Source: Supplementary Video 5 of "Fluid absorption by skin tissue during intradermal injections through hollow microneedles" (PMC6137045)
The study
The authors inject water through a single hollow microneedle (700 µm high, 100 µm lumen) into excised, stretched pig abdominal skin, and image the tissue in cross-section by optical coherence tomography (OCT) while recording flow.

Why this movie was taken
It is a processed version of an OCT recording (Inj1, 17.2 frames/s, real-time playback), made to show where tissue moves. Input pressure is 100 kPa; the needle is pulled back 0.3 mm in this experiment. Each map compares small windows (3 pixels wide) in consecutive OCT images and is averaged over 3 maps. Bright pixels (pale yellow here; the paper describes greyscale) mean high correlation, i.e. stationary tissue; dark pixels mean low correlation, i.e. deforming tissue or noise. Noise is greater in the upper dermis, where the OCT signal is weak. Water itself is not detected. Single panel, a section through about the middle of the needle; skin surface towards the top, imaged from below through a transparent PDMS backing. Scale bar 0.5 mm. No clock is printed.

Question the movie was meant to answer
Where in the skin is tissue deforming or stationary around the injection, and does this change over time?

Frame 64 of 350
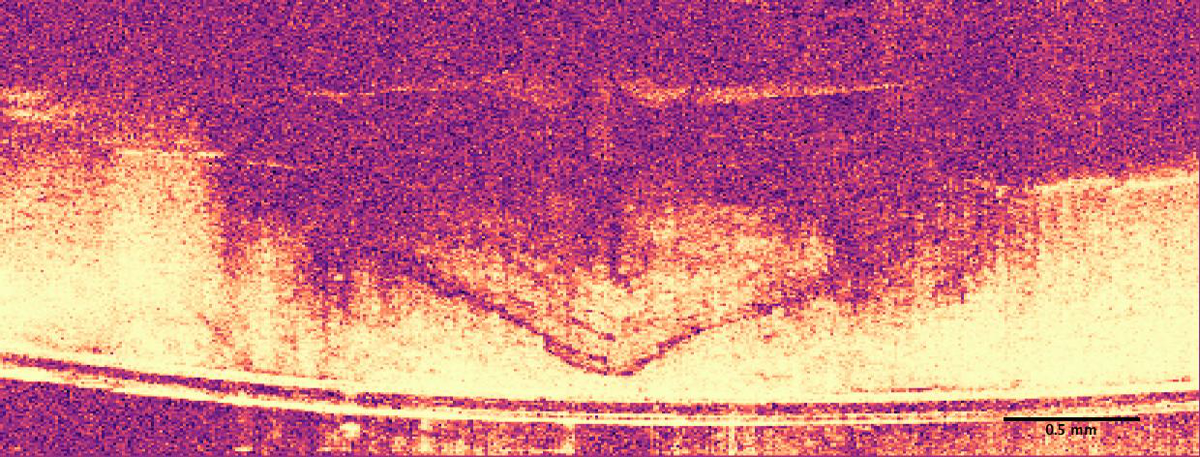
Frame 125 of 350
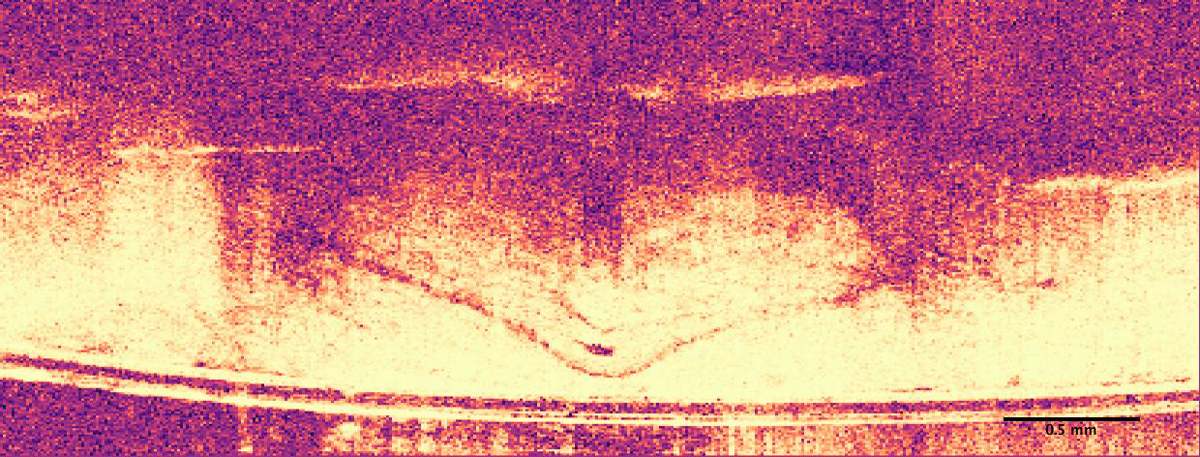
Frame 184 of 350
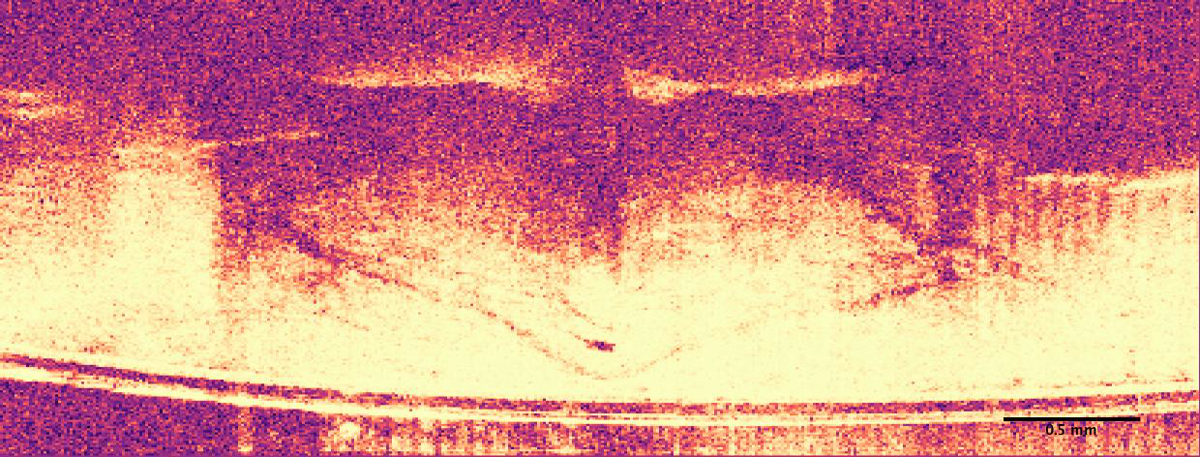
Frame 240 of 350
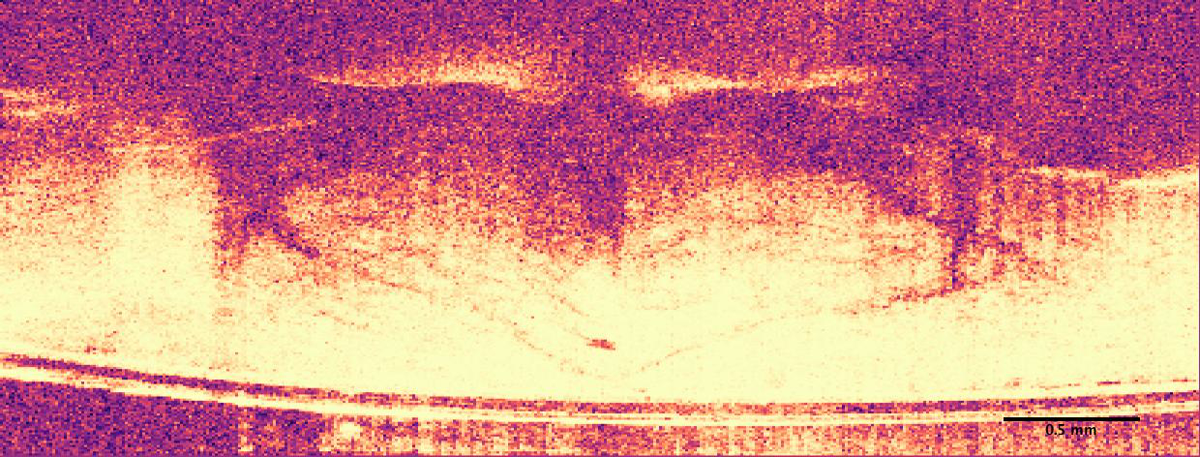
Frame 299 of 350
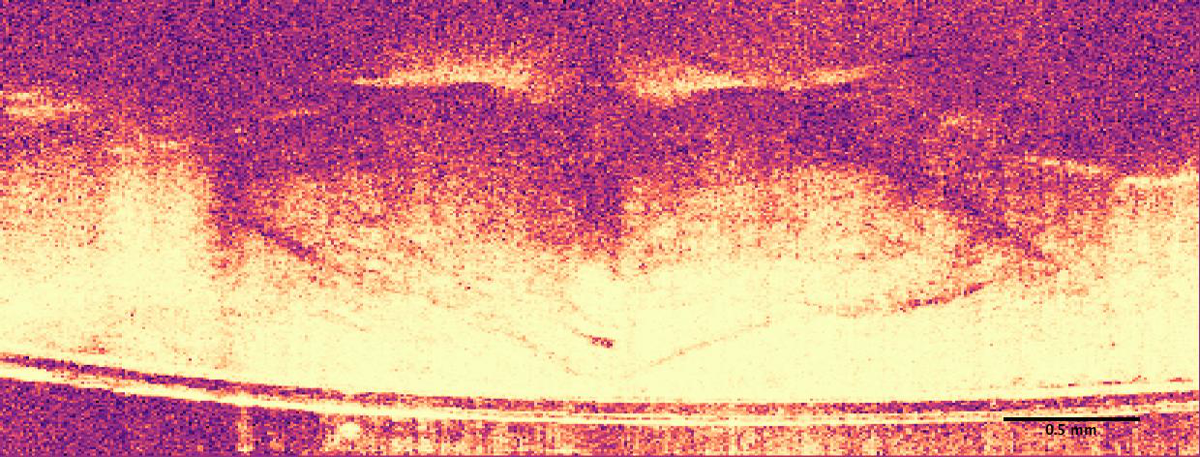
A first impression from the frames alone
V-shaped band and later margin strands may form one saucer-like slip or hydraulic-fracture surface that lifts a block of dermis. Seen: the lower edge of the moving bowl sharpens into a narrow V by frames 50-64, with quiet tissue on both sides. Its arms lead toward the low-correlation margins. As the V fades, activity persists at the margins, and one flank ends with a pointed boundary around the lobe tip. Inference: motion localises on a surface and its active part migrates from the base to the periphery, like an upturned crack lifting a plate under a free surface. Known: pressurised fluid near a free surface can make inclined or saucer-shaped cracks in other materials. Elastic shear after indentation, with no water in the band, remains equally plausible.

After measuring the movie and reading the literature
V-shaped band is an advancing, opening front
In the two skin injections that could be measured, the dark V beneath the microneedle is a real thin band where tissue is mainly pushed apart, with some shear, and it creeps into still tissue with no visible open crack; the paper already plots it as expanding tissue, and no movie tests whether water or elastic recoil drives it.

What cannot be tested comes first: OCT does not see water inside the band, and no retraction at zero pressure was recorded. The cause of the V, water or recoil, is therefore inferred.

The V itself is real. When the needle is pulled back the whole dermis moves, then quiets except for a band about 20 um wide. Its apex stands 35-51 grey levels below its flanks at frames 50-125 and is gone by about 240, while the right margin reaches 77 at frame 344. Points along the arms flicker, so the outward shift is a trend and not a smooth sweep.

The first reader offered a slip surface or a saucer-like crack lifting a block. Tracking raw tissue texture separates these partly. Opening exceeds slip in 18 of 18 position-intervals in Inj1 and 17 of 18 in Inj2; before retraction, 0 of 18 positions open by more than 0.5 px. Tracking noise during injection is larger, up to 1.2 px, and 31 of 36 openings exceed it. Shear exceeds its own limit in 13 of 36, mainly early, so this is opening with some shear. These are many points from only two injections.

A single open crack fits poorly. The widening layer stays as bright as its surroundings in both injections, though a true cleft in Inj1 reads less than half as bright. Tissue above is not lifted as a block: at the Inj1 apex the rise falls from about 16 px to zero under the needle, so it is squeezed. And the ridge outruns the tissue just below it at 12 of 13 detected positions in Inj1 and 7 of 8 in Inj2. Two positions did not advance and four had no measurable ridge.

The best reading is a thin expansion front, probably tissue swelling with water between fixed needle and fixed backing. Unresolved splitting between collagen bundles fits the same data, and elastic recoil may contribute early.

The paper already has this. Fig. 5 traces the V over time; Figs 4a and S8 show expansion on it and compression under the needle; Fig. S6 shows displacement, normal strain and shear for Inj2; Fig. S7 shows no V before retraction; Fig. S9 prints it for five injections. Fig. 3 shows the raw images without marking it. The text calls it the boundary of absorbed fluid and rejects a growing cavity. Injected pig aorta, by contrast, does open a fluid-filled cavity.

What remains new is small: the opening-to-slip counts, the gap test and the comparison of ridge with tissue.

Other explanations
1. Single open saucer crack lifting a rigid block, about 4%. For: localised opening, upturned arms, late marginal strands. Against: no dark gap in 2 of 2; lift fades from about 16 px to 0 within about 70 px (1 injection; same fading in Inj2 interval profiles); ridge outruns tissue at 19 of 21.
2. Diffuse unresolved splitting between collagen bundles, about 13%. Fits opening, advance and absence of a visible gap; no test here separates it from swelling.
3. Pure slip surface, about 2%. Against: 35 of 36. For: real shear in 13 of 36, and the paper's Exz map shows opposite-signed shear on the two arms (Fig. S6), as vertical lift across a sloping band would give.
4. Elastic or viscoelastic recoil without water, about 10%. For: apex near the old tip depth; Fig. S7 text says tissue under the needle is compressed by insertion. Against: tissue directly under the tip shortens, and the margins stay active for over 15 s. The zero-pressure test cannot be run.
5. Artefact, about 1%: pre-retraction nulls 0 of 18; independent raw-OCT tracking.

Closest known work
Nearest: PMC6137045, the source itself (opened): same V, opening sign, outward motion, shear and compression maps. Left as new: only counts of opening against slip, the brightness test for a gap, and the ridge-against-tissue comparison. PMC5454344 (opened): poroelastic cylinder model; porosity rises at the inner wall, slight compression at a constrained outer wall; steady, no sharp front. PMC13308357 (opened; preprint): injected pig aorta goes from permeation and swelling to a fluid-filled delamination cavity, treated as hydraulic fracture; no such cavity is seen here. PMC9851243 (abstract only): subcutaneous poroelastic model.

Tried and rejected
First apex ridge search jumped to the nearby cleft after frame 80; redone. My own correlation map from Video 1 gave ridge rows that jumped between frames at several columns and was not used for advance. Row-372 track weak (0.70). Horizontal displacement maps noisy, so no strain tensor of my own; Fig. S6 supplies one for Inj2. Upper dermis not used. Below-V null in Inj1 gave 2 of 6 at 0.5 px and one of -1.2 px, so the noise limit was raised from 0.5 to 1.2 px. First script returned nothing. Seven literature searches found no other OCT record of a V front in skin, which is weak evidence.

